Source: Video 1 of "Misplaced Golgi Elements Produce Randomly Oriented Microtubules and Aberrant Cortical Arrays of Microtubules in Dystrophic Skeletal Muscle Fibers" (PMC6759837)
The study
The authors compare microtubules and Golgi elements (small, scattered Golgi stacks) in skeletal muscle fibres of wild-type mice and of mdx mice, which lack dystrophin and model Duchenne muscular dystrophy. They film fluorescent microtubule markers in live fibres and also stain fixed fibres.

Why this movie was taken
It is one of the wild-type recordings, to be set against mdx recordings made the same way. It shows a single fibre from the flexor digitorum brevis, a foot muscle, isolated with collagenase and kept at 37°C. The fibre expresses GFP-tubulin (green), which labels microtubules along their whole length, both growing and stable. No drug is mentioned for this recording. Single panel, confocal, 63x objective; the fibre's long axis runs parallel to the long side of the image. 93 frames per minute (about 0.65 s apart) for about 2 min; clock at top left. Scale bar 7.5 µm.

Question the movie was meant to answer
How are microtubules arranged and oriented in a live wild-type fibre, and what, if anything, changes over two minutes?

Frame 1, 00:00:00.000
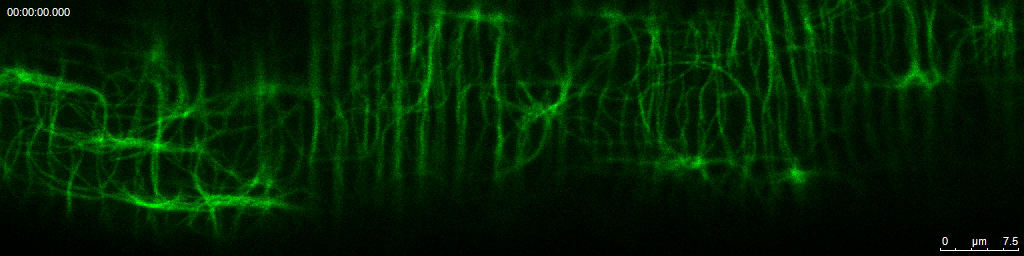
This is the microtubule network of a multinucleated, fully differentiated muscle fibre, apparently caught in a shallow plane near the surface. Muscle fibres lack a centrosome; in earlier work, their microtubules grow from Golgi elements scattered around nuclei and through the cortex, forming a lattice of transverse and longitudinal strands that supports organelle positioning, transport and mechanical signalling. Dystrophin binds microtubules in vitro, and the lattice is disordered in mdx fibres, so this wild-type fibre sets the reference for order and turnover.

At the start, the network is already regionally specialised. Through the middle of the fibre, microtubules run mostly transversely, in roughly parallel strands a few micrometres or less apart. Toward one end, they form a curving mesh joined by thick longitudinal bundles, the brightest over 10 µm long; in the close-up one of these resolves into several strands, so the GFP-tubulin brightness reflects bundling. Elsewhere, microtubules radiate from compact star-like foci, probably nucleation sites at Golgi elements, though the Golgi is unlabelled and crossing bundles could look similar. Arched microtubules outline an oval about 10 µm across, perhaps over a nucleus. The dimmer margins probably lie out of focus. Because GFP-tubulin marks old and new polymer alike, growth, shrinkage and polarity await later frames.

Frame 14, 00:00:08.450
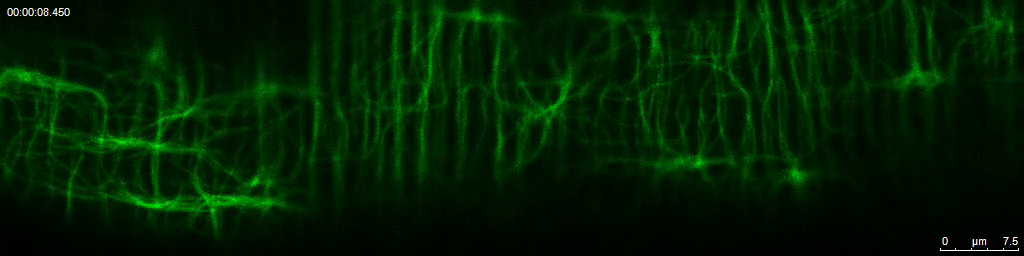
Microtubules inside the oval begin to shorten while the fibre's main framework holds. One microtubule had reached the arch from the longitudinal bundle on the oval's opposite edge; its end now withdraws about 3 µm in 7 s, roughly 25 µm per minute, leaving a fainter strand on the same path. An end in the neighbouring lens-shaped pair starts back too. Polymer is lost progressively from the arch end, as expected when a growing end switches to depolymerisation, and the dim remainder suggests that the path held more than one microtubule. Both ends retreat toward the bundle, so their other ends are probably anchored near its bright spot.

The bundles, star-like foci and most transverse strands keep their positions, so the fibre is not contracting or drifting appreciably. Thin strands in the end mesh blur rather than shorten, partly because video compression smooths the first seconds. A steady strand need not be static: in earlier work the stationary lattice of muscle fibres was built of dynamic microtubules (Oddoux et al. 2013, cited in PMC10171867).

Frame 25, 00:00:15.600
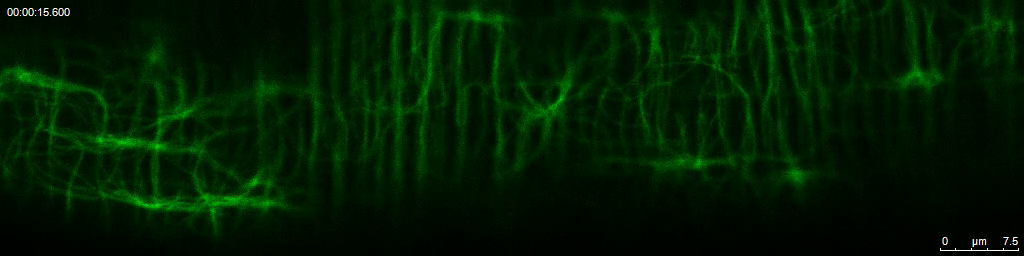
The lens-shaped pair of microtubules inside the oval collapses over these seven seconds, while the arch and the lattice around it stay in place. One arm finishes shortening by about 14 s, having lost some 3 µm at roughly 20 µm per minute; the other starts at about 11 s and is still withdrawing at a similar rate. Both ends retreat toward the bundle bordering the oval. Neighbouring microtubules thus depolymerise within seconds of each other, but at different moments, which fits separate catastrophes better than a whole layer slipping out of focus.

In the end mesh, the bundle crossings, the curved strand descending to the lower longitudinal bundle and the thin branches fanning from the same junction hold their paths, probably paused or crosslinked, though turnover inside bundles stays hidden. GFP-tubulin dims in thick and thin strands alike and the fine strands lose contrast as well, so a slow slip of focus fits better than bleaching or general depolymerisation.

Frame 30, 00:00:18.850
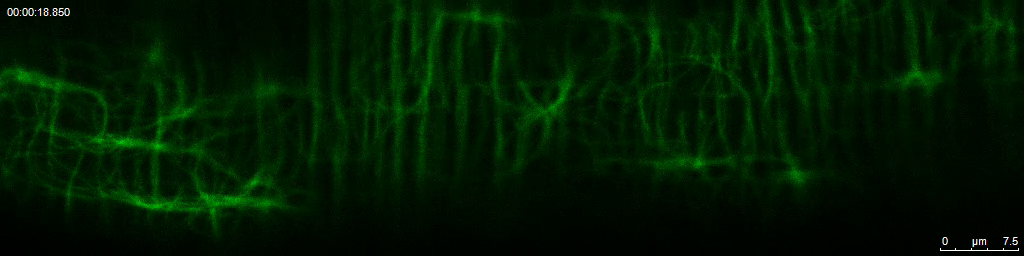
The loss of fine microtubules spreads from the oval to the transverse strands beside it. Inside the oval, the second arm of the lens-shaped pair stops shortening by about 18 s, leaving short stubs on the bundle. Just outside, from about 17 s, a transverse microtubule begins to withdraw toward the star-like focus next to the oval, at about 25 to 30 µm per minute, so nearly 1 µm has gone. Its retreat toward the focus suggests that its stable end lies there, as expected if the focus nucleates or anchors microtubules.

The longitudinal bundles, foci, other transverse strands and the fan of thin branches in the mesh hold their positions. Brightness falls by nearly a tenth and fine contrast drops with it everywhere, so small changes among the dimmest mesh strands cannot be separated from focus.

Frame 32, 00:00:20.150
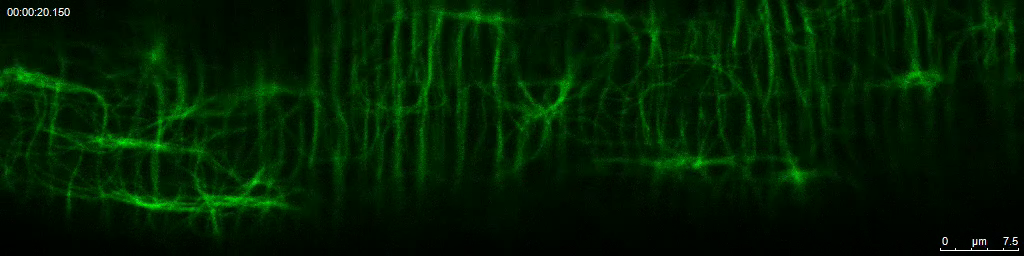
The fibre's surface layer snaps back into focus in these 1.3 s, separating real microtubule loss from blur. GFP-tubulin brightness rises by about a fifth in all regions, regaining its level of about 8 s, and strands sharpen together in the end mesh, around the central star-like focus and across the oval. The rise begins partway through a single scan, so a quick axial step is responsible; an end growing at about 6 µm per minute would add only 0.1 µm. The dimming before it was therefore mostly defocus, not bleaching.

The arch and the strands that held their paths return, but the outer parts of the lens-shaped pair inside the oval do not, which confirms that those microtubules had depolymerised. Beside the oval, the transverse microtubule keeps shortening toward its focus, by about 0.5 µm.

The clearer view shows fine microtubules fanning from a bright spot on the bundle beneath the arch. This supports a cage around a nucleus with a nucleation site at its edge, though neither is labelled.

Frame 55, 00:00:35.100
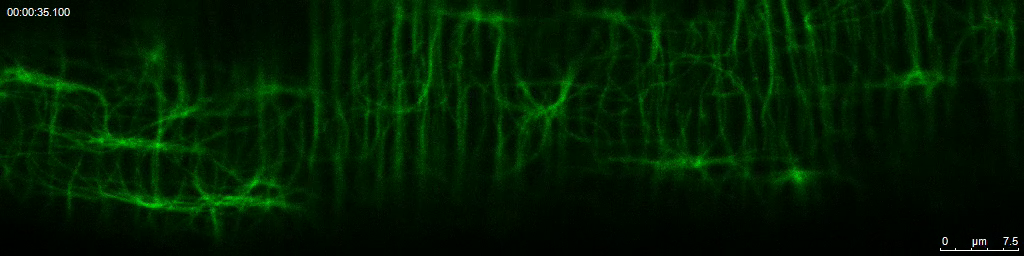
Microtubules that had collapsed in and beside the oval begin to grow back, while the framework holds for another 15 seconds. The transverse microtubule beside the oval first finishes shortening at about 25 s, after losing some 3.6 µm. Meanwhile, at least three ends inside the oval advance from their stubs toward the arch, each by roughly 1 µm along nearly the path it had lost, at about 4 to 6 µm per minute. A neighbouring transverse strand extends at a similar rate. Growing ends marked by EB3-GFP in a companion wild-type fibre from this study move at about 6 µm per minute, so these are very probably polymerising plus ends. Slow regrowth after rapid loss is dynamic instability, and reuse of the same path suggests that remaining microtubules or other structures guide the new ones.

In the end mesh, the bundles, crossings and foci stay in place. Only at the close does the upper part of the curved strand, which joins it to the middle bundle's junction, start to fade.

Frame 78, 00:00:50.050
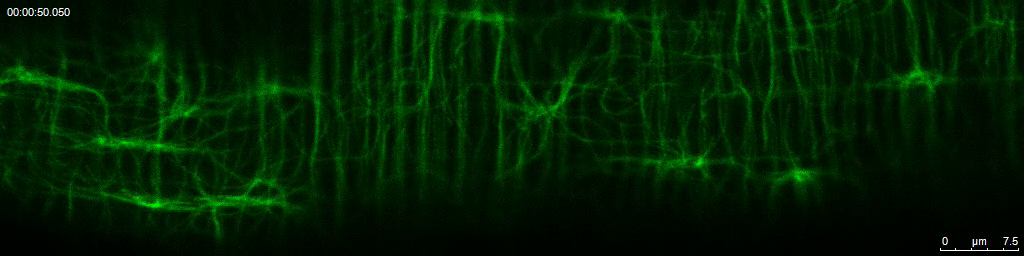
Microtubule growth is now visible in several parts of the fibre. Inside the oval, one end keeps advancing from the bundle toward the arch at about 4 to 5 µm per minute, while from about 40 s another grows the opposite way, from the arch's shoulder toward the bundle, at about 7 µm per minute. In the central lattice, new polymer extends along transverse strands at about 6 to 9 µm per minute. The transverse lattice therefore contains microtubules of both polarities.

In the end mesh, the link between the curved strand and the middle bundle's junction disappears between about 35 and 41 s, over some 2 µm. No end can be followed, so depolymerisation and a swing out of focus both remain possible. From the middle bundle's tapered end, a faint strand first brightens along its length all at once; its end then advances only about 1 µm, at roughly 5 µm per minute. That last part fits polymerisation, whereas the earlier apparent jump was probably a strand coming into focus. The bundles, foci and forked branch keep their paths.

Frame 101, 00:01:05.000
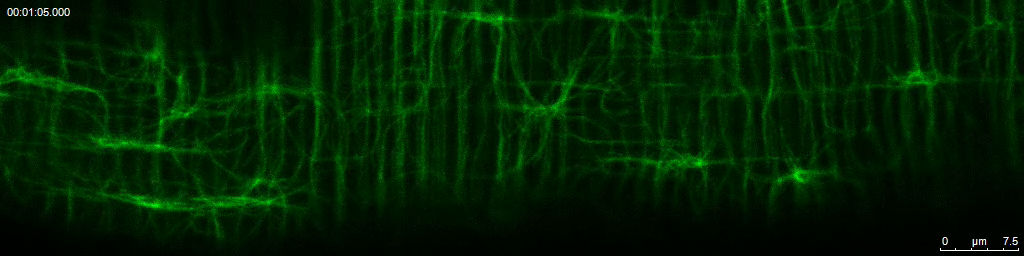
New microtubules keep growing along the transverse lattice, which comes into its best focus so far. The microtubule growing from the arch's shoulder toward the bundle adds nearly 2 µm at about 7 µm per minute, and a transverse strand in the central lattice extends at the same speed from about 50 s. Because these ends follow lines already marked by other strands, growth thickens existing tracks rather than making new ones.

The plane also changes. The arch fades while fine longitudinal strands appear together beside the oval's bundle and across the central lattice, and overall brightness peaks near 59 s. This fits a different depth coming into view, so the arch's fading does not by itself show that it was dismantled.

In the end mesh, one junction becomes more compact: above the middle bundle, microtubules that splayed between an upright strand and an oblique one draw into a narrower column over roughly ten seconds, and the path down to the bundle takes on a sharper elbow. Their attachments persist, so lateral zippering by crosslinkers or motor-driven bending is plausible, though neither is labelled. The earlier candidate on the middle bundle does not lengthen further.

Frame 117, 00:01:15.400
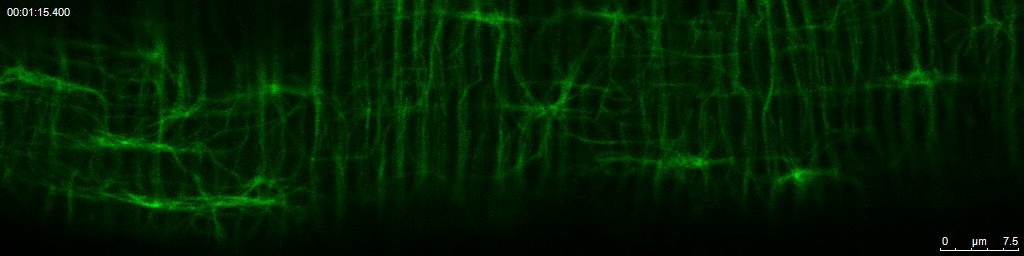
Growth and collapse now run side by side around the oval. The microtubule growing from the arch's shoulder reaches the far end of its track, while the one beside it, which had slowly regrown from the bundle toward the arch, switches back and loses about 2.5 µm in 6 s. Outside the oval, a new end sets out from the direction of the star-like focus at about 6 µm per minute, along the line vacated about 45 s earlier. The track is reused although its microtubule had gone.

In the end mesh, a short microtubule grows from the middle bundle's junction toward the curved strand from about 68 s, at about 5 µm per minute, as if remaking the lost link. Nearby, the bundle's bright end turns smoothly into the oblique strand running to the lower bundle, where at first that strand left as a faint side branch, while its straight continuation dims. Both ends stay attached, so bending or zippering by crosslinkers or motors is plausible. The bundles and foci hold their places throughout.

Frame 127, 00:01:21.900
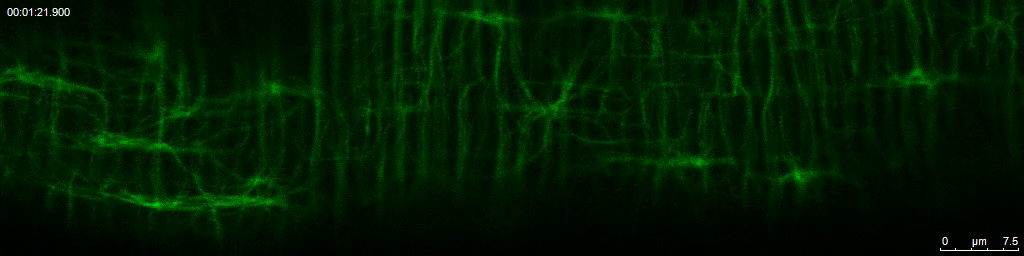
Microtubules go on growing through the transverse lattice during these 6.5 s, each adding about half a micrometre. The new microtubule outside the oval continues along its old track at about 6 µm per minute, and ends in the central lattice advance at about 5 to 7 µm per minute. In the end mesh, the tip of the curved strand starts to extend toward the middle bundle from about 79 s.

At the oval's edge, GFP-tubulin concentrates into a bright knot where oblique strands meet a transverse one. The signal rises there while the network as a whole dims, so microtubules are probably being gathered or bundled at this crossing; polymer growing into it is the alternative.

The bend between the middle bundle and its oblique strand persists, while the straight continuation remains faintly visible. In the gap above, a thin strand between the upper longitudinal strands and the forked branch fades without a clear retreating end, so shortening and bending out of focus stay equally possible.

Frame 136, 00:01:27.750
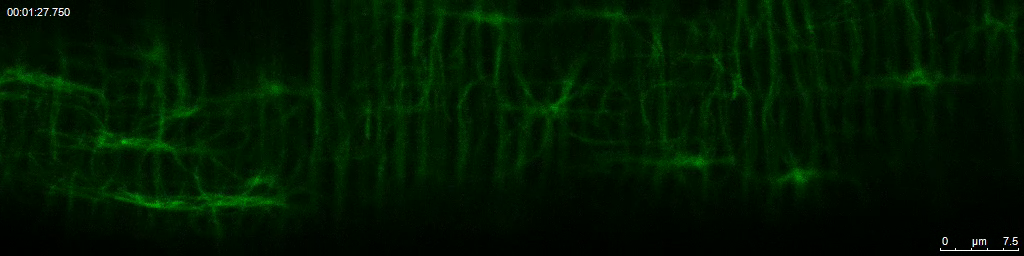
Microtubules keep growing even as the layer slips out of focus. Outside the oval, the regrowing microtubule advances another half micrometre along its old track. Close by, a thin transverse strand loses about 2 µm in 5 s, roughly 25 µm per minute, so one microtubule shortens fast while its neighbour grows slowly. General blur would not produce that contrast.

In the end mesh, the curved strand rising from the lower bundle now projects past the oblique strand it had met. Its end has crept forward by about 0.5 µm at roughly 5 µm per minute, which fits polymerisation and shows that two overlapping strands meet here rather than one continuous one. The bend from the middle bundle into the oblique strand persists, and the knot at the oval's edge stays bright.

Brightness falls by more than a tenth across the network and fine strands lose contrast together, including the thin loops in the mesh gap, which fade along their whole length. Defocus explains that fading better than shortening.

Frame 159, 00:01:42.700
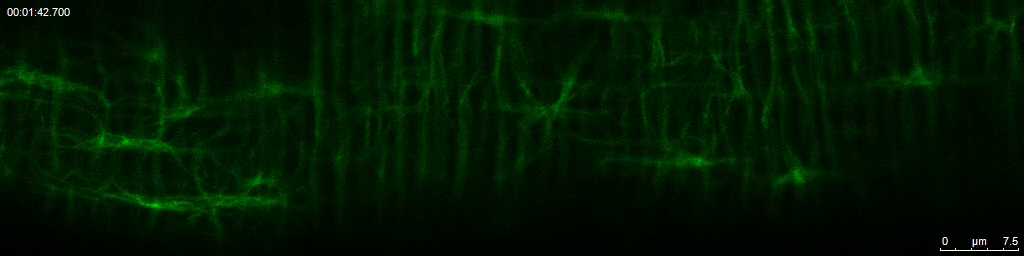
The curved strand rising from the lower bundle is a growing microtubule: its end advances steadily across the mesh gap until it nears the straight continuation of the middle bundle, about 2 µm since it began to extend. The pace, about 5 µm per minute, is close to the 6 µm per minute of EB3-marked ends in the companion wild-type fibre. Its base stays put, and brightness is nearly constant for much of this interval, so a strand merely tilting into focus is unlikely.

Other ends grow too. From about 94 s, one leaves the bright knot at the oval's edge and runs through the oval toward the bundle at about 7 µm per minute. Outside the oval, the regrowing microtubule has now covered nearly 4 µm. Inside, a short arm on the bundle shrinks back and restarts from its stub at about 98 s.

The looping strands in the mesh return along their former paths, so their fading was defocus. The middle bundle's straight continuation clears while its oblique branch thins, so both routes coexist. The fine microtubules beneath the arch also reappear above the bundle.

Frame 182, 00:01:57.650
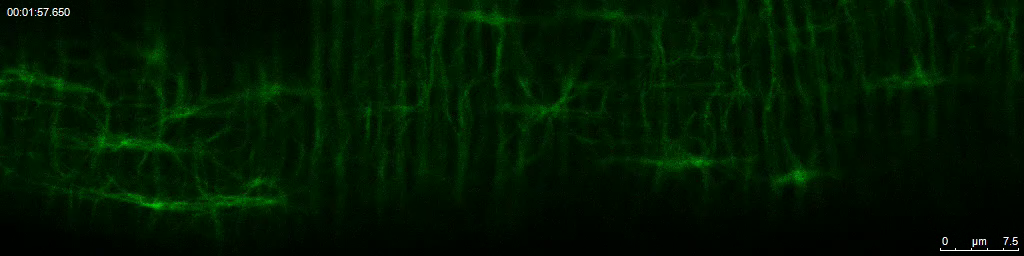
Fine microtubules keep growing within an unchanged framework as the two minutes end. In the mesh gap, an oblique strand above the middle bundle extends its lower end toward the bundle's junction, about 2.5 µm in all since it began at about 93 s, at roughly 7 µm per minute. Steady advance of that end fits polymerisation better than straightening by local pulling. The curved strand, growing up from the other side, has reached the straight continuation of the middle bundle and does not shrink back.

Inside the oval, the microtubule leaving the bright knot completes about 2 µm and reaches a neighbouring strand, and the restarted arm on the bundle gains over 1 µm. Between the mesh and the oval, another end advances along the transverse lattice at a similar speed.

Overall, this wild-type fibre keeps its longitudinal bundles, foci and main transverse tracks in place, while individual microtubules along and between them lengthen slowly and shorten fast. GFP-tubulin cannot resolve ends inside thick bundles; a plus-end marker would be needed there.

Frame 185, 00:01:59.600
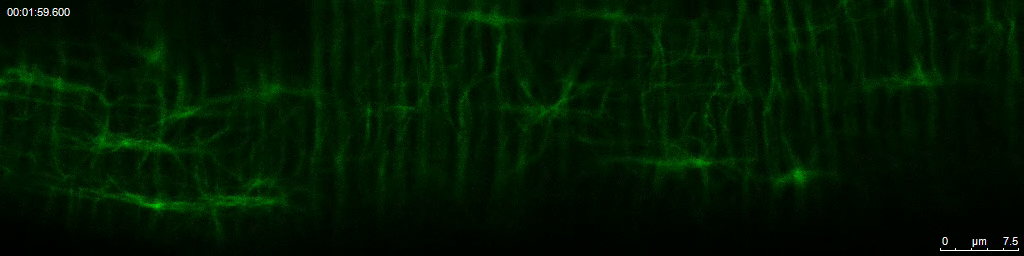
The fibre's microtubule lattice does not visibly rearrange in these last two seconds. The transverse strands, longitudinal bundles, star-like foci and fine microtubules fanning from the bundle below the oval keep their paths. An end growing at about 6 µm per minute would add only about 0.2 µm, so this interval cannot tell paused microtubules from growing ones; a shrinking end at about 25 µm per minute would lose nearly 1 µm, and none is evident.

In the end mesh, the curved strand that grew across the gap remains traceable, with no clear retreat. The recording closes with the framework it began with: transverse tracks, longitudinal bundles and foci, probably anchored or crosslinked. The microtubules along those tracks are not all the same ones, because several were lost and regrown during the two minutes. Growth within the thick bundles remains unmeasured.

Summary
A wild-type muscle fibre keeps a stationary lattice of transverse tracks, longitudinal bundles and star-like foci while the microtubules in it turn over. From 0:00 to 1:59 the bundles and foci stay in place, and the fibre drifts less than 0.2 µm. Along the transverse strands and inside the oval, single ends lengthen slowly, at about 5 to 8 µm per minute, and shorten fast, mostly at about 17 to 25 µm per minute. Dozens of such episodes can be traced. Clear examples are the collapse of strands inside the oval (0:02–0:18) and their regrowth (0:19–0:50), and a transverse microtubule beside the oval that shrinks 3.6 µm (0:17–0:25) and is replaced along the same line (1:06–1:46). In the end mesh, one strand grows 2.3 µm across a gap (1:19–1:46).

Focus changes too: it recovers abruptly at 0:20, is best near 0:59 and is poorer after 1:25. It accounts for most of the general brightening and dimming. It does not account for ends that move steadily while neighbours stay still.

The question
The movie answers this for arrangement and, in good part, for change. Microtubules run mainly transversely through the middle of the fibre, with longitudinal bundles in a curving mesh toward one end and foci with radiating strands. This framework persists, while individual microtubules show dynamic instability along it. Ends grow in both directions across the fibre, so the transverse lattice has mixed polarity. The growth speed matches that of EB3-GFP comets in a companion wild-type fibre from this study (about 6 µm per minute).

Some changes stay unsettled. The upright strand between the middle and lower bundles fades by more than half by 1:05, and the arch also fades; thinning and a change of depth both remain possible. The link lost in the mesh near 0:35 and the junction that narrows by 1:05 show no moving end. GFP-tubulin hides ends inside thick bundles, and one wild-type fibre cannot show how mdx differs.

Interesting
1. Transverse strands repeat about every 2 µm, clear at 1:05, close to sarcomere length. Microtubules may follow the sarcomeres, though unpolymerised GFP-tubulin between myofibrils could add to the pattern. I am confident of the spacing, less of its cause. Co-label alpha-actinin and test whether stretching the fibre widens the spacing.

2. The transverse lattice gives way abruptly to the mesh, across a few micrometres, throughout the movie. The mesh may mark a specialised domain, such as the surface near a nucleus or the neuromuscular junction, or simply another depth. I am confident of the boundary, unsure of its meaning. Take z-stacks with nuclear dye and bungarotoxin.

3. Lost microtubules regrow along their old lines, and several retreat toward, and regrow from, a bright spot or focus (0:02–0:50, 1:06–1:46). The foci could therefore hold minus ends, and neighbouring microtubules or the sarcomere pattern could guide new ones; crosslinked crossings that protect stubs would look similar. I am confident of the reuse, moderately of the anchoring. Film a Golgi marker with EB3, then wash out nocodazole and see whether regrowth starts at the foci and follows the old tracks.

